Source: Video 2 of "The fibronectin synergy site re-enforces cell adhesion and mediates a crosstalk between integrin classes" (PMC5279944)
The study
Fibronectin (FN) is an extracellular matrix protein that cells bind through integrins at an RGD motif; the nearby synergy site is an additional contact for α5β1 and αIIbβ3 integrins. The authors made mice whose synergy site is inactivated by replacing two arginines with alanines (Fn1 syn), and test what the site does in the animal and in cultured cells.

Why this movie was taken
It is one of a pair of live recordings of cells on normal or mutant FN; this one is the mutant. Mouse kidney-derived, SV40 large T-immortalised fibroblasts lacking their own FN (Fn1-KO) were starved overnight and placed in slide wells coated with plasma FN purified from Fn1 syn/syn mice (pFN syn, 10 µg/ml). These cells carry α5, αv, β1 and β3 integrins. Single greyscale panel that looks like transmitted light; no fluorescent marker is mentioned. One frame every 90 s; the printed clock runs from 00:00:00 to 03:00:00 (3 h). A scale bar is drawn, but its length is not given.

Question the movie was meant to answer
How do these fibroblasts attach to the mutant FN, and how do their shape and contact with the substrate change over time?

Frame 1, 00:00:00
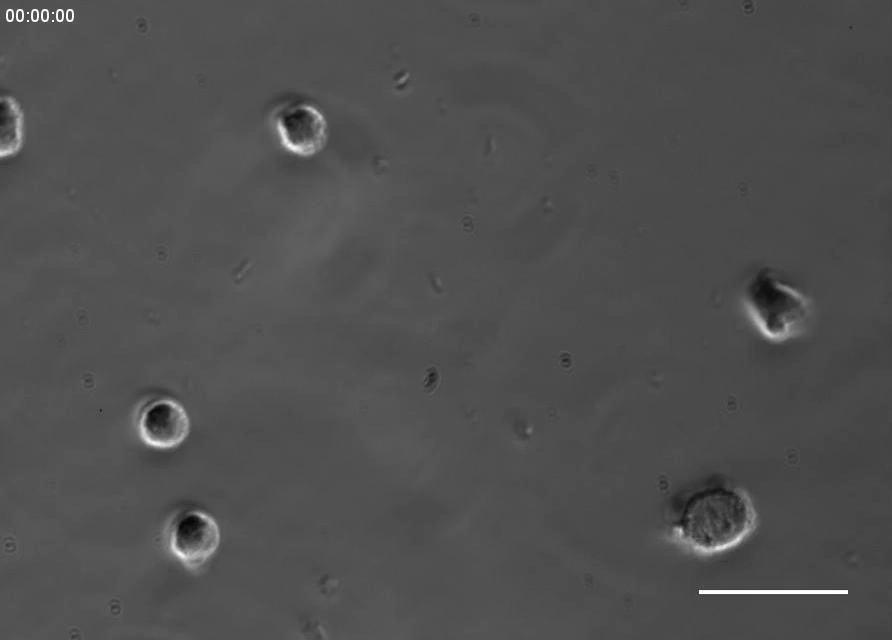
These fibroblasts make no fibronectin (FN) of their own, so at the start the adsorbed mutant FN is the main FN they can grip, through α5β1 and αv-class integrins. Normally, integrins bind the RGD motif, cluster and recruit talin and kindlin, which couple them to actin; Arp2/3-driven protrusion then pushes the membrane outward over new ligand, while myosin pulls on the adhesions and strengthens them. In other work, the synergy site stabilises the α5β1–FN bond, especially under load. αv integrins need only RGD, so the movie asks how well cells attach and spread when α5β1 has lost this second contact and αvβ3 can still engage.

The cells are at the very beginning of that process. Most are still compact near-spheres, held round by cortical actomyosin tension, and their bright rims mark steep, thick edges with no flat lamella around them. Two cells depart from this: one is angular, and the lower-right one is broader and granular, with a small irregularity at its edge. They may be starting to flatten, though blebbing or poor health could look similar. A single frame cannot tell whether the round cells are already bound or merely resting on the FN.

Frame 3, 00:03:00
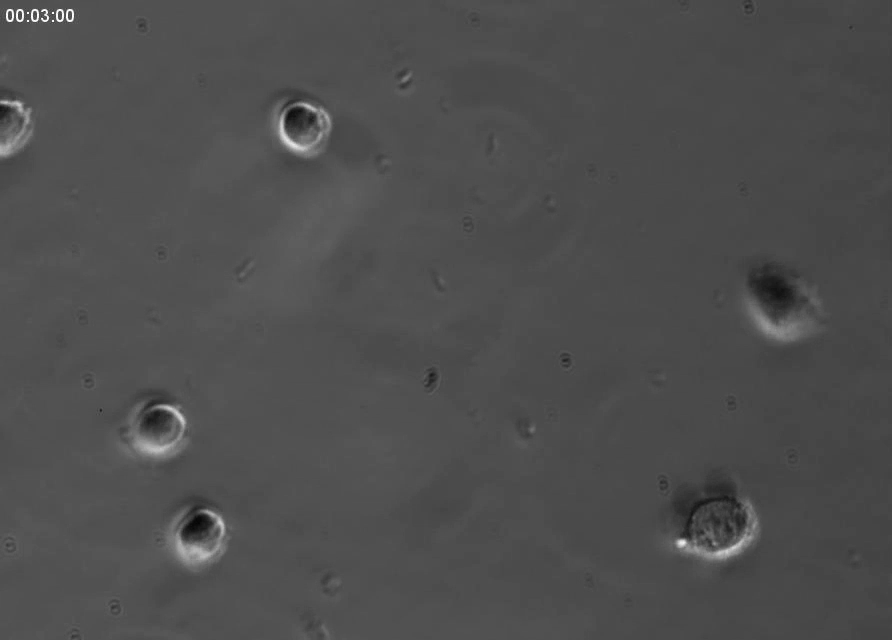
The cells are still in the earliest phase of contact: their surfaces are active, but no cell has a flat lamella yet. Over three minutes most round bodies keep bright, steep edges, so cortical tension still outweighs outward protrusion. The edges nonetheless change. The cell at the left border goes from a smooth rim to a jagged one, and the upper of the two lower-left cells gains a faint, uneven fringe around part of its base. These are probably small blebs or actin-driven ruffles probing the mutant FN, and the fringe could be a first attempt at spreading, though a slight focus change would also alter the rims.

The angular cell changes more than its neighbours: it loses most of its steep rim and carries small bumps along one edge, so it has probably begun to flatten, although focus may contribute. The granular cell keeps its bright edge knob and pushes out rounded, dark bulges on its upper side. These look like membrane blebs rather than a spreading edge, which favours poor health. The cells stay near their starting places, but that alone does not prove integrin-mediated attachment.

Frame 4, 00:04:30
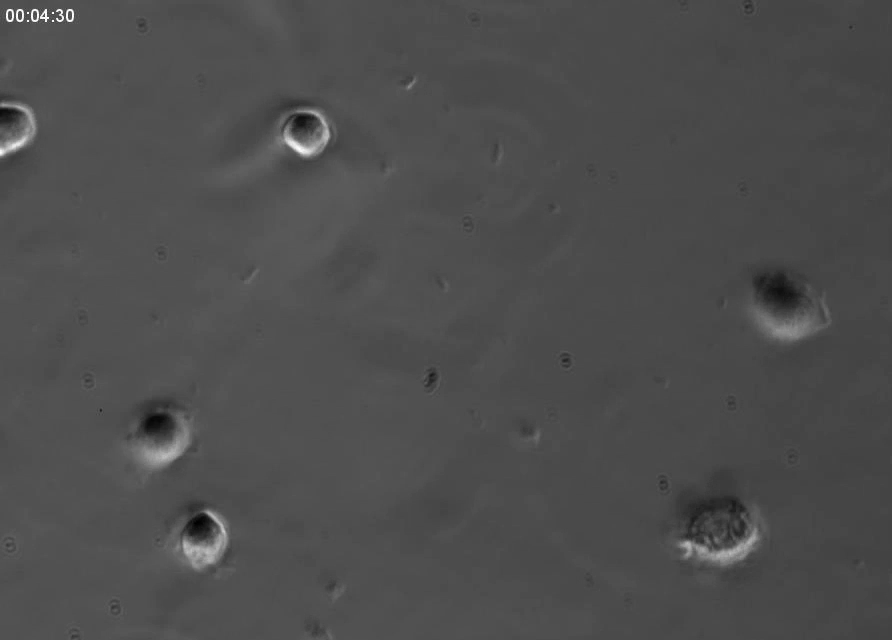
The cells still look like they are at first contact, with thick, rounded bodies and no broad lamella, so cortical tension probably still dominates. The cells and the specks on the substrate shift together by a similar small amount, so this is stage drift, not migration. The specks also change sharpness, so focus moved, and the lost bright rim of the upper lower-left cell need not mean it flattened.

Around that cell's base, however, the uneven fringe persists, and the angular cell shows a crisp, pointed edge on one side. These could be the first small actin-driven protrusions gripping the mutant FN through RGD, or basal edges newly brought into focus. A broad, blurred shadow also appears on the lower-left flank of the still-round upper cell; it could be a first outgrowth or something floating past. The granular cell's blebs stand out further from its upper side, and the bright knob at its edge changes outline, while the left-border cell's jagged rim is smooth again, suggesting a transient bleb or a focus effect.

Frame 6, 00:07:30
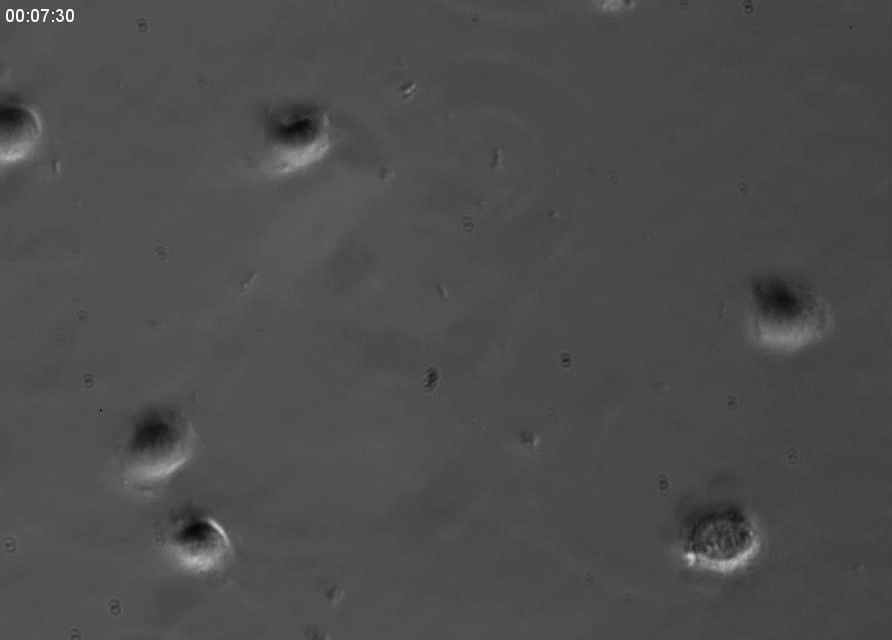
The fibroblasts are probably passing from first contact into early spreading, each on its own schedule. The upper cell shows this best: it was a compact sphere, pushed out a short, pointed extension on its lower-left side by 06:00, and now has a broader, uneven base without its complete bright rim. Actin polymerisation, held by new integrin–RGD bonds, probably drives this outgrowth, although a bleb could begin similarly. The upper lower-left cell has also widened, and its basal fringe persists, which strengthens the case for flattening there. Its neighbour and the left-border cell have lost part of their rims, but focus could contribute.

If this is spreading, the mutant FN supports its first step, though the movie cannot say whether αv-class integrins or weakened α5β1 bonds carry it. No cell has a broad lamella yet. The angular cell's point has gone, so it was not a lasting protrusion. The granular cell does not spread; one of its blebs has become a paler, rounded dome, more like swelling membrane than a lamella. The cell appearing at the top edge enters largely through stage drift.

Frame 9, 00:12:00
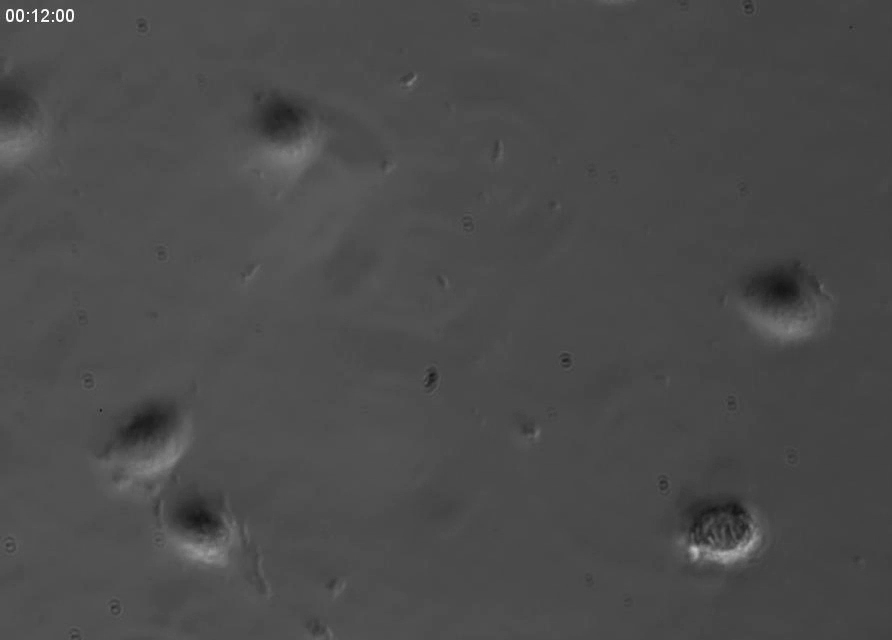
Several fibroblasts have now moved from probing to true spreading: they push thin, actin-driven lamellae over the mutant FN while their bodies begin to lower. The lower of the two lower-left cells changes fastest. It kept its bright, steep rim until 09:00, with only small specks around it, then lost that rim as a sharp, thin margin appeared well beyond its body by 12:00. A flat sheet probably joins the two, though a narrow process is possible. Its neighbour elongates and turns its basal fringe into an uneven, ruffled apron, which supports my earlier reading of flattening. The upper cell extends a pointed base, and the right-hand cell broadens with small edge ruffles.

The outgrowth is lopsided, so adhesions probably hold new membrane better at some sites than others. The mutant FN therefore permits early spreading, probably through RGD, but which integrin carries it remains unresolved. The granular cell still does not spread. Instead a thin-walled, rounded blister widens from its upper side, which makes poor health more likely than slow adhesion. The left-border cell's blurring could be focus.

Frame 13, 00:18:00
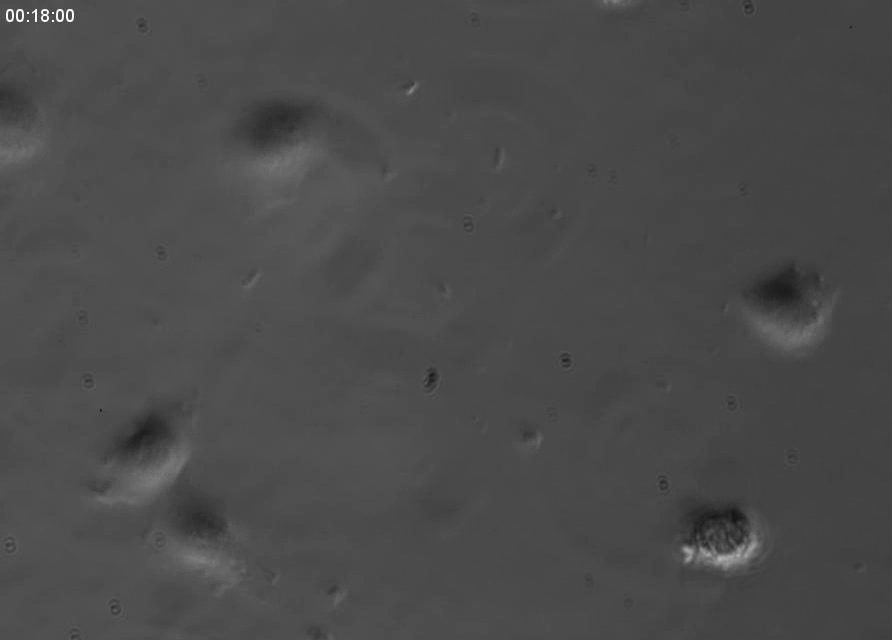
The fibroblasts are now flattening as well as protruding: their domed bodies sink and widen, probably as Arp2/3-driven edges gain new integrin–RGD contacts and cortical tension yields. The lower of the two lower-left cells changes fastest. Most of its steep shading goes between 12:00 and 15:00 and it then fades more slowly, while substrate specks and its neighbour stay visible, so focus alone is unlikely. Its far margin also loses contrast, but traces of it remain well beyond the body at 18:00. A raised ruffle has probably settled into a thin sheet, which supports my earlier inference.

Its neighbour's ragged apron becomes a more continuous edge by 16:30–18:00, with a ruffle at one corner, suggesting that scattered protrusions are merging into a lamella. The upper cell broadens and shows a faint thin margin beyond its body. The right-hand cell grows angular, probably because a few adhesions hold its corners while myosin pulls between them. The mutant FN thus supports continued spreading; the granular cell still fails to spread.

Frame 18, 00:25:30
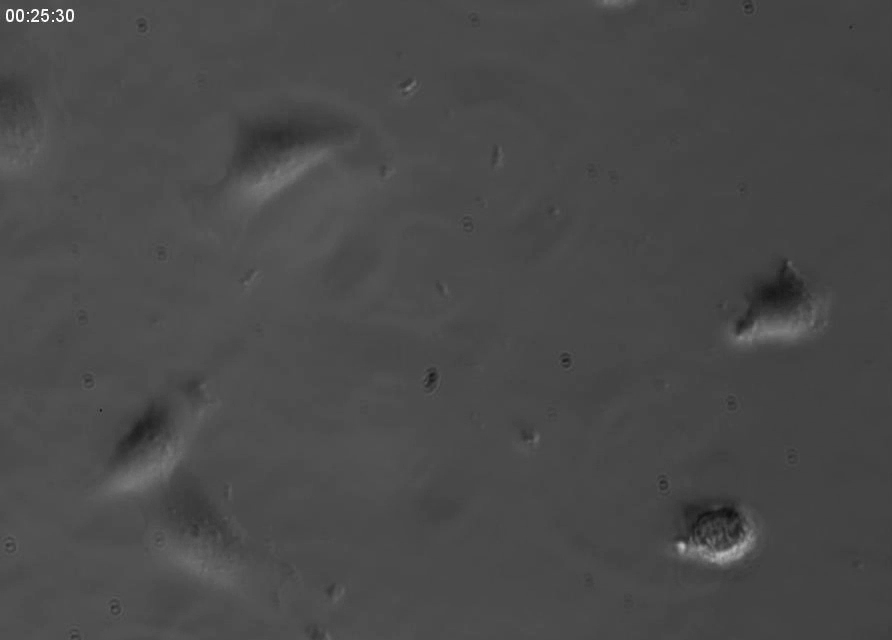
Several fibroblasts are now pulling as well as spreading, replacing rounded outlines with corners joined by straight edges. The upper cell extends its lower-left side from about 21:00, and its underside gradually straightens between that corner and the opposite tip. Adhesions probably anchor the corners while actomyosin tightens the edge between them. If so, bonds to the mutant FN can bear some load; αv-class integrins may help, but the movie cannot show this.

The upper lower-left cell draws out into a spindle, losing its ruffle at one end and gaining one at the other, perhaps an early sign of polarity. Its neighbour keeps flattening and extends its faint margin outward, as expected when cortical tension yields. The left-border cell also loses its bright rim, probably by flattening.

The right-hand cell's ruffles and small projections shift around its edge until 24:00; within 90 seconds it then forms two sharp corners, suggesting its earlier protrusions rarely stabilised. The granular cell remains unspread.

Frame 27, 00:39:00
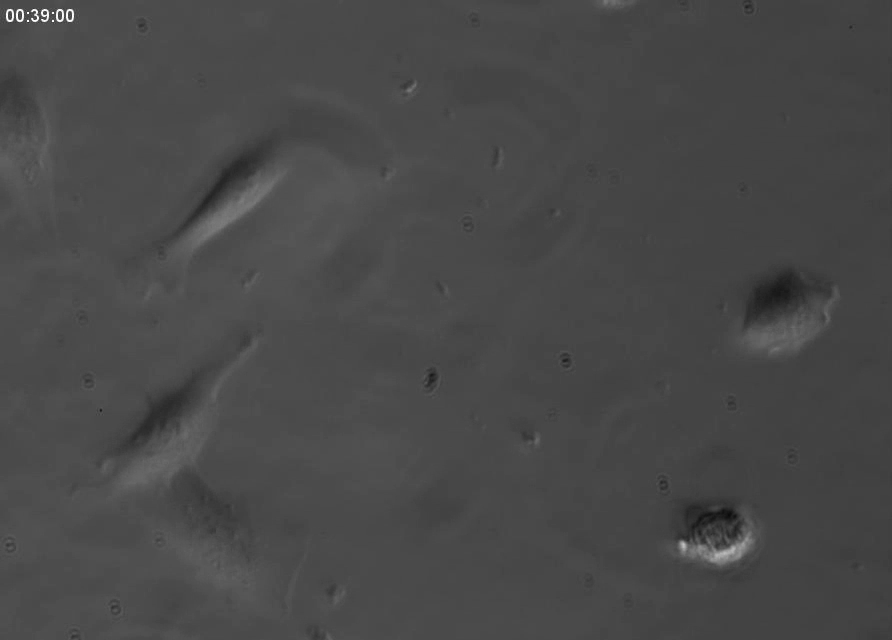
Two fibroblasts are now polarising, stretching from angular shapes into long spindles. The upper cell's dome narrows and shifts toward its lower-left end, by roughly a third of the scale bar between 25:30 and 39:00. At the opposite end the broad body has drawn back; the shading still seen there is mostly fixed background present before the cell spread, so it does not show a sheet. By 39:00 the advancing process ends in a small, ragged fan. Actin polymerisation probably extends these ends while adhesions hold them and actomyosin draws in the sides. The upper lower-left cell turns its broad ruffle, faint at 30:00, into a knobbed process by 33:00. The process lengthens, and its curved flank straightens by 39:00, suggesting tension along an anchored arm. The left-border cell also sends out a long, tapered process by 34:30. RGD-based bonds to the mutant FN therefore seem to support polarised shape, though force and integrin type remain unmeasured.

The right-hand cell loses both corners by 27:00, so they were not lasting anchors. It cycles through short projections, then loses its bright rim between 33:00 and 36:00 and broadens, probably a delayed start to flattening. The lower-left neighbour stays flat; the granular cell remains unspread, and its blister keeps widening.

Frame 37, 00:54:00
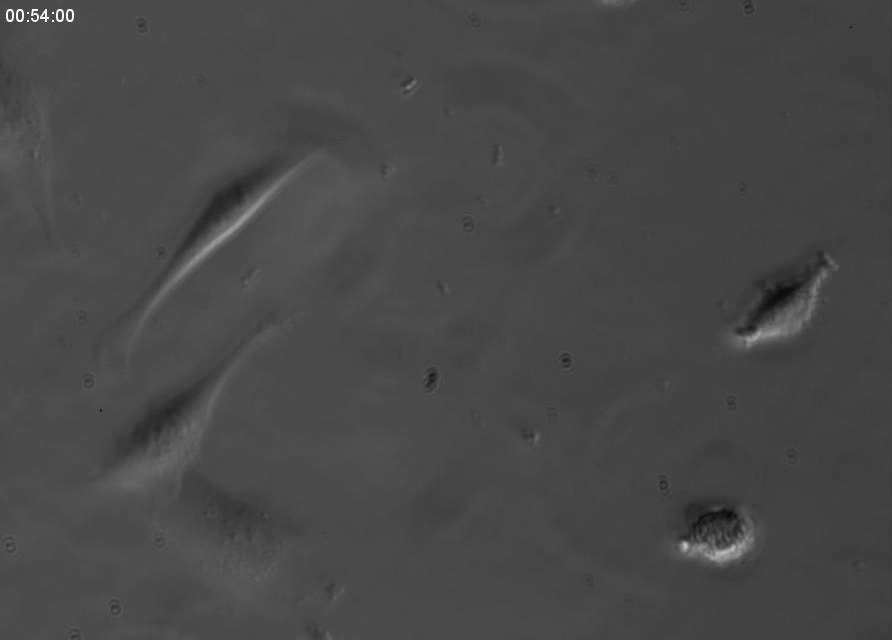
The two polarised fibroblasts are consolidating into taut spindles, with protrusion at their ends and tension along their flanks. The upper cell keeps extending its leading process, whose ragged end repeatedly reshapes but moves outward overall. From about 46:30 its inner flank tightens into a smooth, concave ridge that runs the length of the cell. Actomyosin, probably bundled along that edge, seems to pull between adhesions near the two ends. The cell below lengthens its arm too, and by 49:30 the blunt knob has thinned into a faint tip, as if a raised ruffle had settled onto the mutant FN. These contacts apparently hold under some load, although the integrins responsible remain unseen.

The right-hand cell behaves differently: it sends out jagged projections around 49:30, then by 54:00 narrows into a steep-sided, knobbed spindle. Contraction probably outpaced adhesion along its sides, so its earlier broadening was not lasting flattening. The left-border cell fades further, consistent with thinning, and keeps its tapered process, so it too is becoming elongated. The granular cell remains unspread, while its blister widens.

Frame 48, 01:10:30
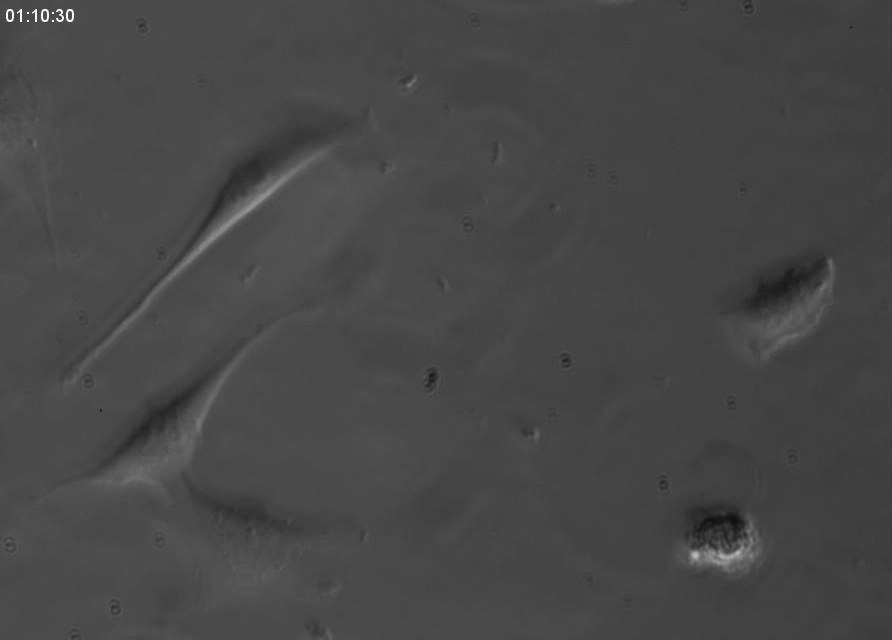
The two spindle cells are now anchored at widely separated ends, and the tension between those ends is reshaping them. The upper cell lengthens its lower-left process until about 01:07:30, then the tip stalls. Meanwhile the ragged fan narrows to a thin strand, the thick body shifts back toward the opposite end, and a short process with a tiny fan appears there by 01:10:30. Actomyosin is probably drawing the body toward this newly protruding end, so the process I called leading may be becoming a tail, although this is not yet clear migration.

The cell below extends its upper arm and adds a fine process at the other end, with concave edges between its corners, as expected if contractile actin spans discrete adhesions. Its flat neighbour gains a sharper curved edge, probably also under tension.

The right-hand cell's narrowing was temporary: it forks around 01:00:00, smooths and widens by 01:03:00, then pushes out a thin, ruffled margin by 01:10:30. This suggests late, halting spreading on the mutant FN. The granular cell remains unspread.

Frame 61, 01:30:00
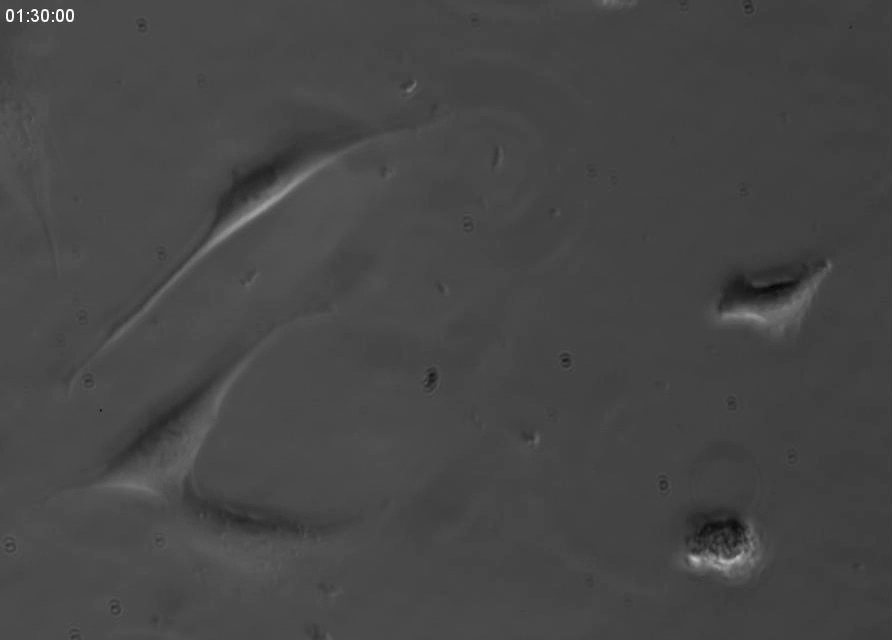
The spindle cells now hold their shape under tension, while the right-hand cell still fails to stabilise its protrusions on the mutant FN. The upper cell's lower-left tip shortens and thickens around 01:16:30, then a finer strand reaches the old position again by 01:27:00. Its opposite end draws out a narrow process that briefly carries a small fan at 01:27:00 and lies clearly farther out by 01:30:00. Actin-driven growth has probably shifted to that end, and the thick body continues to creep the same way, but slowly and with its lower-left tip still planted, so this is stretching more than migration. The cell below barely changes, and its flat neighbour's edge sharpens into a ridge, as expected if adhesions balance actomyosin pull.

The right-hand cell loses the margin I read as late spreading. It forms two knobbed arms by 01:16:30, collapses into a rod by 01:21:00, sprouts short projections, then widens at its left end with a concave lower edge. Its adhesions probably turn over before a lamella consolidates, though the movie cannot tie this to the missing synergy site. The granular cell remains unspread.

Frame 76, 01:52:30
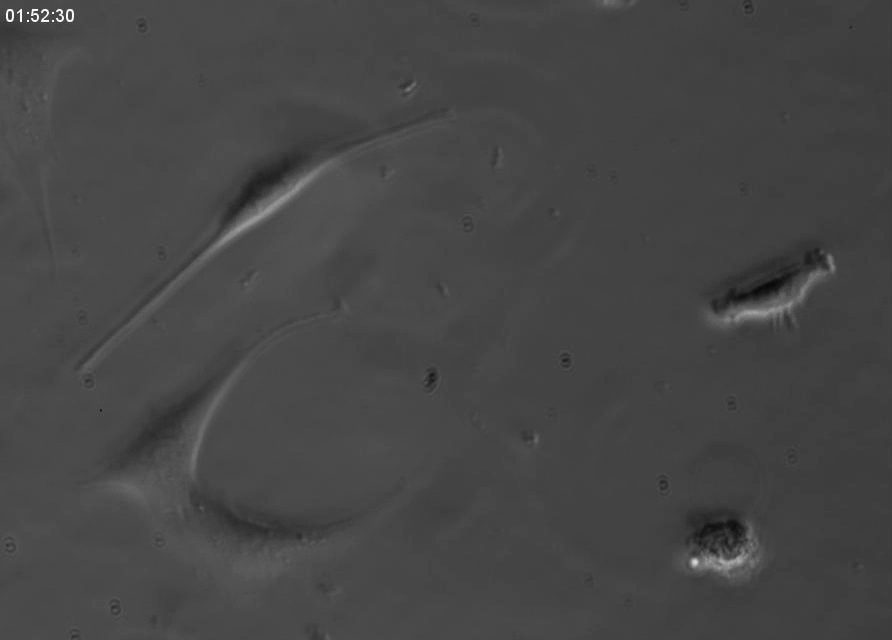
The right-hand cell again spreads and contracts, but this time some of its contacts seem to outlast the retreating edge. By 01:33:00 it opens into a broad, softly shaded sheet. By 01:37:30 it has drawn into an elongated shape, and by 01:42:00 fine spikes line its lower flank. They persist as the cell shortens into a knobbed rod. These are probably retraction fibres, membrane tethers left where adhesions held while actomyosin pulled the edge back, although filopodia could look similar. If so, this refines my turnover explanation: some bonds to the mutant FN hold, yet contraction still overcomes spreading.

The upper cell straightens into a spindle with two thin arms. The far arm becomes sharply defined while the lower-left tip draws back slightly and blunts, suggesting sustained tension without net migration. The cell below flattens further, and its concave edge now runs smoothly into its neighbour's, whose process lengthens along the same arc; contact between them is likely, but a true junction is not shown. The left-border cell exposes a wider, thin sheet. The granular cell remains unspread.

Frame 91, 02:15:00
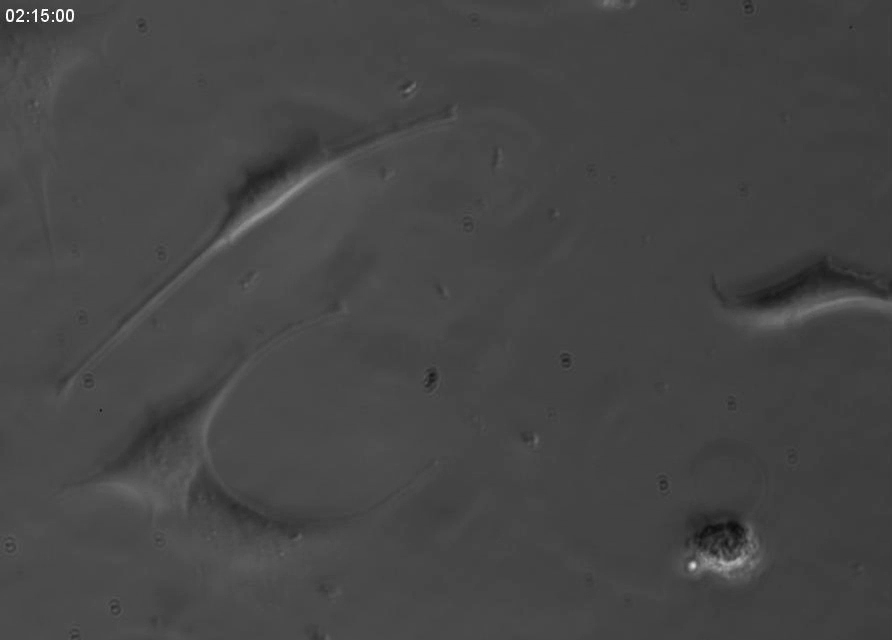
The right-hand fibroblast finally turns its cycles of spreading and collapse into one-sided extension. It opens into a soft sheet at 01:57:00 and contracts into a spiky rod by 02:03:00. By 02:07:30 it swells into a smooth, rounded lobe at its far end, then flattens and stretches out of view with a taut, concave flank by 02:15:00. The opposite end hardly moves and keeps a thin, hooked strand, probably a process or retraction fibre. Actin-driven protrusion has probably become confined to one end, perhaps after a pressure-driven bulge, while old contacts anchor the other. Contraction therefore no longer always wins on the mutant FN, though whether this polarity lasts is unclear.

The upper cell extends its lower-left tip again, so the retraction I noted was temporary; its outer flank spikes at 02:07:30, then becomes ragged, showing local protrusion despite the stable spindle shape. The two lower-left cells now show a distinct boundary beneath a shared smooth arc, which supports contact, perhaps with overlap, and possibly shared tension. The granular cell remains unspread.

